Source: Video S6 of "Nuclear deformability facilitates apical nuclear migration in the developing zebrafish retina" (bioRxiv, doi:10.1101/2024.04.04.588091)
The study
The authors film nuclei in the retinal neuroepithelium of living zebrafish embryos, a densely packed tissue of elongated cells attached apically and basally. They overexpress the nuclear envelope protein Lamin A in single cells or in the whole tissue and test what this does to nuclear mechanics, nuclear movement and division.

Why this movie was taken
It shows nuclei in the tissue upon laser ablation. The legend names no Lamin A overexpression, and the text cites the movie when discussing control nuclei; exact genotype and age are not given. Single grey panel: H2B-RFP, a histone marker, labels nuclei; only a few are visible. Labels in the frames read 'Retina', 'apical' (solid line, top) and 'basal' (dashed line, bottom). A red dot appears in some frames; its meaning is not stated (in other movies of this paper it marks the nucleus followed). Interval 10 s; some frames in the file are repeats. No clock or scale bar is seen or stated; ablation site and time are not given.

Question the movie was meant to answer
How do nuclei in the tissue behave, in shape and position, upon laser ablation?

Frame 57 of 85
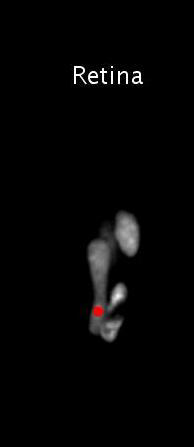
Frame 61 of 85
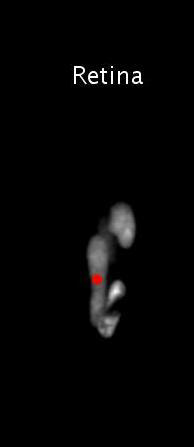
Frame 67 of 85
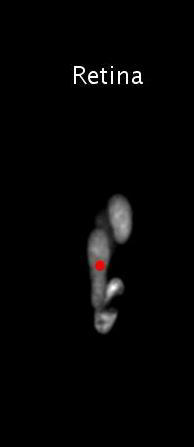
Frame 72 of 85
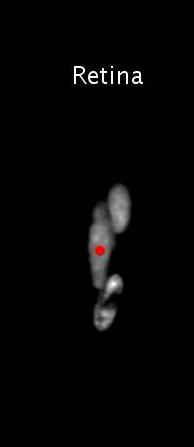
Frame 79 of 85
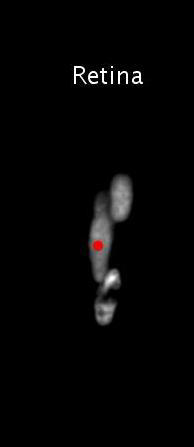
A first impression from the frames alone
The followed nucleus's withdrawal speeds up late and then stops abruptly beside the apical cap, which does not look like simple elastic recoil. Seen: while the neck is refilling (frames 52-57) the tip barely retreats. Its fastest retreat comes later, at about frames 65-72, after the hourglass is gone, and it nearly stops by about frame 74 once the tip lies beside the apical cap. The caps move far less over the same period. Established: a freely relaxing elastic or viscoelastic body usually recoils fastest at first. Inference: the tip may have been held by friction, by neighbours or by wedging between the caps and then slipped free, or the followed cell may have pulled its nucleus back actively. The notes' reading of mostly elastic recovery fits the neck refilling better than this later withdrawal.

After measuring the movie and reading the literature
Stretched nucleus's late retreat is partly whole-nucleus movement
In one movie, after a neighbouring nucleus was cut by laser, the tip of a nucleus that had stretched into the gap drew back about twice as fast for its last 80 seconds, mostly because the whole nucleus also began to shift back, and then stopped at about its original length.

This is one nucleus in one movie, and the cause cannot be tested here: there is no membrane or cytoskeletal label, 3D stack, perturbation or repeat.

A laser cuts one nucleus at frame 36; a neighbour stretches past the remains, thins to an hourglass, refills and withdraws. The reader saw its tip withdraw fastest late and then stop, and argued against simple elastic recoil.

The tip motion is real. Against the apical cap it retreats at 1.3 px/frame, changes to 2.9 near frame 64 and stops near 72.5, far better than an exponential. Bootstrap and patch matching agree, and the speed-up survives when the uncut neighbour is the reference. The reader overstated the early stillness: retreat has begun by frame 55.

The tip alone misleads. The midpoint of the whole nucleus also accelerates apically between frames 65 and 73, against caps and neighbour alike. If a snagged tip had simply let stored strain go, shortening should have sped up. With my main rear edge it goes from 1.42±0.07 to 1.37±0.26 px/frame, and a planted doubling would have been seen. Three of four rear definitions agree; the far-left shoulder disagrees, with shortening faster by 0.76±0.30. That edge also follows the tapering head, but I cannot dismiss it, and a rise of about a third is not excluded.

Which end was held is also relative. Against the caps the rear is still before frame 65; against the neighbour the tip nearly keeps pace and the rear falls back. So a held tip is not ruled out, only a dominant burst of nuclear recoil is disfavoured.

The stop occurs at about the pre-cut length (62.3 against 58-62.6 px), although the length fit levels off about four frames after the tip. Completed recovery and jamming against the cap cannot be separated.

My preferred cause is passive: the nucleus lags, wedged beside the cut one, in tissue relaxing apically, and catches up once its tip clears the basal cap in projection; about 0.5. Active pulling (0.2), pinned-tip recoil (0.15) and local tilt (0.1) remain. The reader is partly right: simple recoil does not account for the late phase, but an active pull is not shown.

The source text only cites the movie as an example of extreme, fluid-like deformation; the earlier preprint could not be opened. Speed peaks during nuclear recoil after confinement are known in cultured cells (PMC6627020). What remains is one in vivo case, needing repeats with a membrane label in 3D.

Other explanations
1) Tip pinned, then nuclear strain released ('slipped free'). FOR: the tip nearly keeps pace with the neighbour until f65 and then leaves it, and the far-left shoulder gives faster shortening. AGAINST: 3 of 4 rear definitions show no speed-up, and the head moves apically too, whereas free contraction alone would not move it so. As main cause 0.15; friction or wedging of the whole nucleus, released, belongs to the preferred reading.
2) Active apical pulling by the followed cell: fits the translation and its brevity; untestable with a histone label. 0.2.
3) Local tilt or depth change: a dim nucleus brightens and total signal rises about 10% to f71, then falls; against, neighbour and apical-cap brightness stay steady and left-side head patches also move. 0.1; global refocus below 0.05.
4) Tracking error where tip and basal cap overlap (f60-67): edge columns there read slightly too apical, which would understate the later speed. 0.05.
5) Stop from jamming against the apical cap rather than completed recovery: position and length both coincide; not separable.

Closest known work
NEAREST: PMC6627020 (opened in passages): HT1080 nuclei leaving pores show a delay and then a speed peak with nuclear rounding ('recoil'). Same: late acceleration during shape recovery after confinement. Differs: migrating cultured cells; there the peak accompanies faster shape change, here (3 of 4 rear definitions) no such change is detected. It leaves open whether this happens in development or repair. LEFT AS NEW: one in vivo instance, after withdrawal from a laser wound, where shape recovery and displacement can be partly separated.
PMC11338266 (passages): acceleration in 3D channels with elastic release; recovery about 20 min; hydrogel.
PMC5931692 (passages): ablating a soma in mouse cerebral wall gives a quick inward shift; tissue elasticity moves nuclei passively; no intrusion and withdrawal.
PMC9376816 (passages): nuclei deform like drops with surface tension; cultured cells.
PMC4309187 (passages): review of stress-release tests. PMC7175345 (no matching passage).

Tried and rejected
Red dot as position: jumps between parts of the nucleus. Fixed-start-row tip finder: fails at neck and dot. Rear at f84-85: tracking failure, dropped; the length fits in a check include it and are unused. Neighbour-area growth f71-78: merge with the dim nucleus. Single and delayed exponentials for the tip: worse than logistic or piecewise fits. Whole-frame drift: objects move at different rates. My first claims that the rear was simply 'held' and that shortening was strictly constant: narrowed after a check.

